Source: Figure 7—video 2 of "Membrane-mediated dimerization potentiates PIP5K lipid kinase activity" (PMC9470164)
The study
The authors rebuild lipid phosphorylation reactions from purified proteins on supported lipid bilayers on glass, image them by TIRF microscopy, and ask how the human kinase PIP5KB, which converts PI(4)P to PI(4,5)P2, is regulated on membranes. There are no cells.

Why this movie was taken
The bilayer is divided by a chromium grid on the coverslip into 5 µm x 5 µm corrals, so many small membrane reactions run in parallel while sharing the solution above. The kinase here is 10 nM PIP5KB (D51R), a point mutant made to disrupt the dimer interface; a companion movie uses wild-type kinase. The starting membrane is 96% DOPC, 4% PI(4)P. The single greyscale channel is 20 nM Alexa488-PLCδ, a sensor that binds PI(4,5)P2. One panel; a clock in seconds is printed at top left, reading 168 s in the first usable frame and 1198 s in the last. Scale bar stated as 10 µm.

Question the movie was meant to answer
How does the PI(4,5)P2 sensor signal behave over time in each corral, and how do the corrals compare with one another?

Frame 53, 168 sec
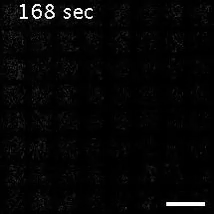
Each corral is a separate patch of fluid bilayer holding roughly a million PI(4)P molecules in its upper leaflet. Its lipids cannot cross the chromium walls, but kinase and sensor can exchange through the shared solution. PIP5KB docks on the membrane and uses ATP to phosphorylate PI(4)P to PI(4,5)P2. From other work, the kinase also binds its own product, so early PI(4,5)P2 holds more kinase on the membrane and speeds the reaction; D51R keeps this product-driven recruitment (PMC11405805). Wild-type PIP5K can also dimerise when dense on the membrane, which raises its activity. D51R should leave mainly the monomer and its product feedback. With no phosphatase listed, PI(4,5)P2 should only accumulate. The test is whether corrals convert in step or whether chance differences in kinase recruitment spread them apart.

At 168 s the reaction has made little PI(4,5)P2: the PLCδ sensor has risen from almost nothing at 0 s but is still nearly invisible as recorded. Corrals on one side look brighter, in a smooth trend across neighbours. The same trend is there at 0 s, before any appreciable conversion, so it is probably uneven background or display cutoff and not reactions running ahead. The speckle inside the corrals is mostly noise and compression, so it cannot be read as lipid clusters. The membranes are probably still in the slow phase before feedback takes hold.

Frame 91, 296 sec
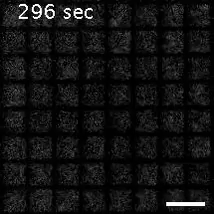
PIP5KB (D51R) is now making PI(4,5)P2 in every corral, and the membranes are converting nearly in step. Over these 128 s the PLCδ sensor signal climbs gradually and grows more than fourfold across the array, though the earlier level was partly hidden by the display cutoff. No corral jumps to a high level or stays dark. Modest differences are already real once flicker is averaged out: corrals scatter by about 15% around the mean, and one edge corral, next to the corner one, carries only about 60% of its inner neighbour's signal.

Because lipids cannot cross the barriers, the broad similarity means each patch receives about the same kinase activity from solution. Probably many brief, weakly productive landings by monomeric kinase average out within each 25 µm² patch. The climb steepens through the interval, as mild product feedback would produce, but the display cutoff exaggerates early steepening, and no corral shows a sharp take-off. The sensor is still dim, so conversion is probably far from complete.

The side-to-side trend has not grown with the signal, as expected if it comes from uneven background or display cutoff.

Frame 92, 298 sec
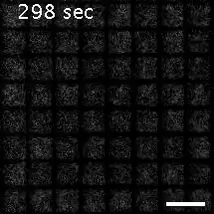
The D51R kinase added no detectable PI(4,5)P2 in these 2 s: PLCδ reports the same low level across the array, and no membrane takes off. That fits the slow, array-wide rise already seen, in which the kinase makes too little product in 2 s to stand out from frame-to-frame noise.

The short gap does show which differences can be trusted. The speckle inside each corral rearranges completely, so it marks no lasting PI(4,5)P2 domain. The average brightness of whole corrals flickers too, but their ranking is largely kept, so part of the spread between corrals is a real difference in PI(4,5)P2, sensor background or bilayer. In other supported bilayers, lipids diffuse at about 2-3 µm² per second (PMC4704007), which carries them several micrometres in 2 s, nearly the width of a corral. New PI(4,5)P2 should therefore spread through its patch about as fast as it is made. Each corral probably behaves as one well-mixed reaction, best judged by its average signal over longer intervals.

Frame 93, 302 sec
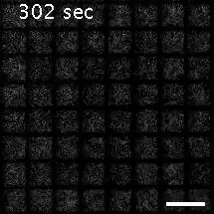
The D51R kinase produced at most a few percent more PI(4,5)P2 in these 4 s, barely above the noise of the whole array. No membrane has taken off or dropped out. Changes in single patches since 298 s are no larger than the usual frame-to-frame flicker, so they do not show kinase arriving at or leaving a particular corral.

This sets a limit: at this stage, no patch here has product feedback strong enough to drive a burst of conversion within seconds. That fits slow, shared accumulation by kinase that probably binds weakly and exchanges with solution. It cannot show that feedback is absent, because a gradual acceleration would not appear over so short a time. The ranking of corrals again largely persists, so small standing leads exist even though none is visibly growing. Whether they widen has to be judged over the next minutes, as PI(4,5)P2 builds up.

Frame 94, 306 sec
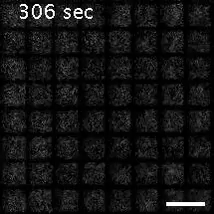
The D51R kinase again produced no burst of PI(4,5)P2 over these 4 s: PLCδ stays dim in every corral. The internal texture has reshuffled again, but corrals that were slightly ahead at 302 s mostly remain so, without visibly extending their lead. These are small standing differences and not the start of a self-reinforcing burst.

Over the 10 s since 296 s the array has gained about 8%, so conversion is slow but measurable when all corrals are averaged. Slow sensor binding is an unlikely brake, because a PH domain such as that of PLCδ probably leaves PI(4,5)P2 membranes within seconds and so should track the lipid closely. More likely, the kinase adds only a small fraction of each patch's PI(4)P pool in this time. This still fits slow, shared conversion, but 10 s is too short to tell a steady rate from gentle feedback.

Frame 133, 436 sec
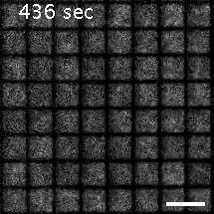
The D51R kinase keeps adding PI(4,5)P2 to all corrals in parallel: over these 130 s the PLCδ signal rises about two-and-a-half-fold, with no burst in any patch. The rise is also getting faster, with the rate now nearly twice that at 296 s. Little of the membrane has been lost to the display cutoff since then, so the acceleration is probably real. In other work single wild-type PIP5KB molecules stay on PI(4,5)P2 membranes for only about 1-3 s, and D51R is still recruited as product builds (PMC11405805). Binding should therefore settle within seconds, and a speed-up lasting minutes favours product feedback, although slow delivery of kinase from solution remains possible.

The early differences between corrals persist. The edge corral next to the corner one still has only about 70% of its inner neighbour's signal, and two patches in the third row are equally dim. Corrals above the edge laggard in the same column are brighter, so a smooth illumination trend is unlikely to explain it. These patches may have received less kinase, or their bilayers may hold less PI(4)P or be less intact. All still brighten, so they are lagging or limited rather than inactive. If they catch up later, a rate difference is more likely.

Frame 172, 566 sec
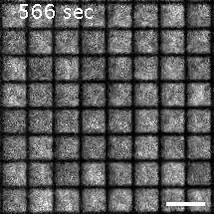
The D51R kinase converts PI(4)P to PI(4,5)P2 fastest so far in this interval. PLCδ signal nearly doubles in these 130 s, gradually in every corral, with neither a sudden take-off nor a plateau. The rate still increases although PI(4)P must be falling, so something is raising the activity on the membrane; product-driven recruitment of kinase is the likeliest cause. Substrate is not yet limiting.

Modest differences between corrals are now easy to follow. The lagging edge corral brightens but has not caught up, and two patches in the third row stay dimmer than those beside them. The corral inward from the edge laggard is among the brightest. The ranking is almost unchanged since 436 s, which argues against flicker, and the sharp contrasts between neighbours argue against smooth illumination. They could reflect small early differences in kinase recruitment carried forward by weak feedback, or fixed differences in PI(4)P content or bilayer quality; the persistent ranking fits both. Strong feedback amplifying chance recruitment should pull corrals much further apart, whereas the spread grows only in proportion to the shared rise and stays near 11% of the mean. Whether the laggards eventually reach the same ceiling should help separate rate from membrane composition.

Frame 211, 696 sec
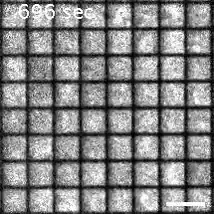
The D51R kinase is still converting PI(4)P across the whole array, but the reaction has begun to slow. PLCδ signal climbs by about 46% over these 130 s, with no burst, yet by 696 s the rate has fallen to about two-thirds of its peak. Very little of the membrane is at the display ceiling, and the dimmer parts of the corrals slow too, so falling PI(4)P is the likelier cause. The smooth course fits many kinase molecules landing, acting and leaving, with moderate product feedback now losing to substrate loss.

The persistent laggards, the edge corral and the third-row patch, brighten too but remain dimmer than their neighbours. The edge corral keeps climbing at a nearly constant rate, a little below the peak rate of typical corrals, so it begins to gain on the slowing array. Its deficit is therefore not being amplified. Slower conversion fits this, though a smaller PI(4)P pool could add to it. Another patch in the third row, dim at 566 s, now nearly matches some of its neighbours, so not every difference is a fixed limit.

The brightest corrals now show near-white blotches, probably noise and compression near the display ceiling rather than PI(4,5)P2 domains. Clipping there makes corrals seem to converge a little more than they do.

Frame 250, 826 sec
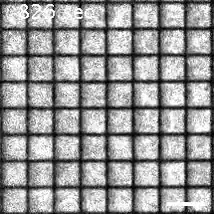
The D51R kinase is running short of PI(4)P. PLCδ signal climbs by only about 12% over these 130 s, with no burst in any patch, and by 826 s the rate is a small fraction of its peak. Many corrals contain near-white areas, but the greyer, unclipped parts slow in the same way, so dwindling substrate explains the slowing better than the display ceiling. Sensor saturation is unlikely: in similar corral experiments with 20 nM of this sensor, generally fewer than 0.1% of PI(4,5)P2 lipids carry a probe (PMC8617498).

The third-row laggard comes closer to its neighbours, and the edge corral brightens while staying visibly dimmer than its inner neighbour. Clipping of the brighter patches exaggerates this convergence. A safer comparison is with the past: the edge corral has now reached about the level typical corrals had at 696 s, some two minutes behind them. At lower levels its lag was nearer one minute. A widening lag fits a slower reaction rather than a late start alone, although a smaller PI(4)P pool remains possible.

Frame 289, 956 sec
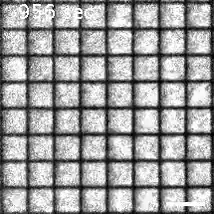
The D51R kinase has nearly reached the end of the shared reaction. PLCδ signal rises by only about 3% over these 130 s, after about 12% in the previous interval, and the rate has fallen to almost nothing by 956 s. PI(4)P is probably running low in most corrals, so each kinase landing finds less substrate. With no phosphatase listed to remove PI(4,5)P2, the level should hold once substrate is gone. Display clipping hides a little of the brightest membrane, but the unclipped parts level off as well, so the approach to a plateau is real.

The edge laggard still gained while most corrals were flat, and now sits near the level typical corrals had at 826 s, which favours a slower reaction over a much smaller PI(4)P pool. The third-row laggard has itself stopped rising, at about 12% below its neighbours and at a level where typical corrals were still climbing fast. It is less clipped than they are, so a smaller accessible PI(4)P pool or poorer bilayer is likely there. The near-white patches in individual corrals come and go within tens of seconds, so they are not bursts of conversion.

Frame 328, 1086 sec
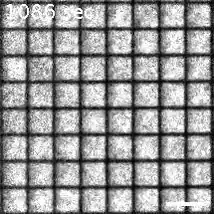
The shared reaction has probably reached its end: PLCδ signal no longer rises in these 130 s and instead slips by about 2% across the array. Clipping alone is an unlikely cause, since the grey, unclipped parts of the corrals do not brighten either. The simplest reading is that D51R kinase has used up most of the accessible PI(4)P, and PI(4,5)P2 persists because no listed enzyme removes it. The small decline is similar in the wild-type companion movie after its plateau, so it is probably sensor bleaching or slow focus change rather than loss of lipid. Kinase losing activity could also have helped to flatten the signal.

The edge laggard has stopped rising too, about 5% below the array average, as expected of a slower reaction reaching a nearly similar ceiling; its inner neighbour is one of the brightest corrals and makes it look further behind. The third-row laggard stays more than 10% dimmer than the array even though everything has levelled off. A slow rate should have let it gain, so a slightly smaller PI(4)P pool or poorer bilayer is now more likely there. Apart from such small offsets, the isolated membranes arrive at similar endpoints.

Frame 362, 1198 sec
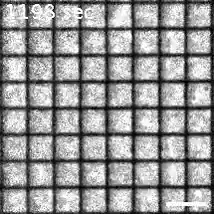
The array has settled into its end state: PLCδ reports nearly the same high PI(4,5)P2 level throughout these 112 s, sagging by about 2% with no rise in any part of the array. A level that holds this well fits a PI(4)P pool that is largely used up and a product nothing removes; the slow shared sag is probably bleaching or focus.

The third-row laggard remains about a tenth dimmer than the array average, which strengthens the case for a fixed difference in lipid content or bilayer quality. The edge laggard is only a few percent below average, so most of its earlier deficit was a slower reaction, with perhaps a slightly smaller pool as well. A small dark spot stays fixed near the outer wall of a fourth-row edge corral, possibly a bilayer defect or adhering material.

Over the whole movie, the isolated membranes converted gradually and nearly in step to similar endpoints, passing half their own final level within about 90 s of one another. In the wild-type companion movie the same spread is about 270 s, with corrals switching steeply at different times. D51R kinase therefore shows little amplification of chance recruitment. Lost dimerisation is the likely reason, although that movie used 5 nM kinase and this one 10 nM.

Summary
PIP5KB (D51R) lands from the shared solution on isolated bilayer patches and uses ATP to convert PI(4)P to PI(4,5)P2, which PLCδ reports. Lipids stay inside their corral, so each patch is a separate reaction, while kinase and sensor exchange through solution.

At 168 s PI(4,5)P2 was barely detectable. By about 300 s every corral held a low level, within about 15% of the mean, and steps of 2-4 s showed no bursts. Signal then rose in all corrals along a smooth sigmoid: the rate about doubled from 300 s to its peak near 550-600 s, the corrals passed half their final level between about 490 and 580 s, and the rise was slowing by 696 s. It was nearly over by 826 s, peaked around 956 s, then sagged by 3-4% to 1198 s. The plateau probably means accessible PI(4)P was mostly used and no listed enzyme removes PI(4,5)P2; the sag, also seen with wild-type kinase, is probably bleaching or focus.

Many brief landings by mainly monomeric kinase, averaged over each patch, probably explain the shared timing. The movie shows neither dimerisation nor individual kinase molecules.

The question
In each corral the sensor signal rises smoothly from near zero to a plateau, and the corrals do so nearly in step. None takes off early or stays dark. Their ranking is set by about 300 s and persists, with a relative spread near 11% during the main rise and 3% at the end. A few lag modestly, most clearly the seventh-row edge corral and two third-row patches at 566 s.

The movie answers this clearly for the overall pattern: 302 and 566 s show the shared rise, and 826 and 1198 s the approach to plateau. It is less exact for the spread at the start, where low signal is cut off, and at the end, where about a tenth of the corral area is clipped. In the wild-type companion movie the corrals fall out of step: when the array averages half, single corrals range from about 25% to 96% of their final level, against 40-60% here. Half-times vary by about 52 s (standard deviation) there and 20 s here. Losing the dimer interface is the likely reason, but kinase concentration also differs (5 nM wild type, 10 nM D51R).

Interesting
1. Conversion accelerates for minutes although PI(4)P is falling, so D51R probably keeps product feedback without strong divergence between corrals. Other work also finds D51R recruited as PI(4,5)P2 builds (PMC11405805). Confidence is moderate: slow kinase delivery or a nonlinear display could contribute. Test: repeat with some PI(4,5)P2 at the start, which should shorten the slow phase.

2. The laggards behave differently. The edge corral rises more slowly, with a lag growing from about one minute to two, then ends only about 4% low, suggesting slower conversion. The dimmer third-row patch runs close to normal timing relative to its own plateau, which is about 11% low, suggesting less PI(4)P or poorer bilayer. The lasting differences are fairly certain, their causes are not. Test: add a fluorescent lipid and labelled kinase, then repeat on the same grid with fresh bilayers.

3. A small dark spot stays fixed near the outer wall of the fourth-row edge corral from about 370 s to the end. It could be a bilayer hole or debris blocking sensor. Confidence is high that it is fixed, low on its identity. Test: image a membrane dye and measure recovery after bleaching.

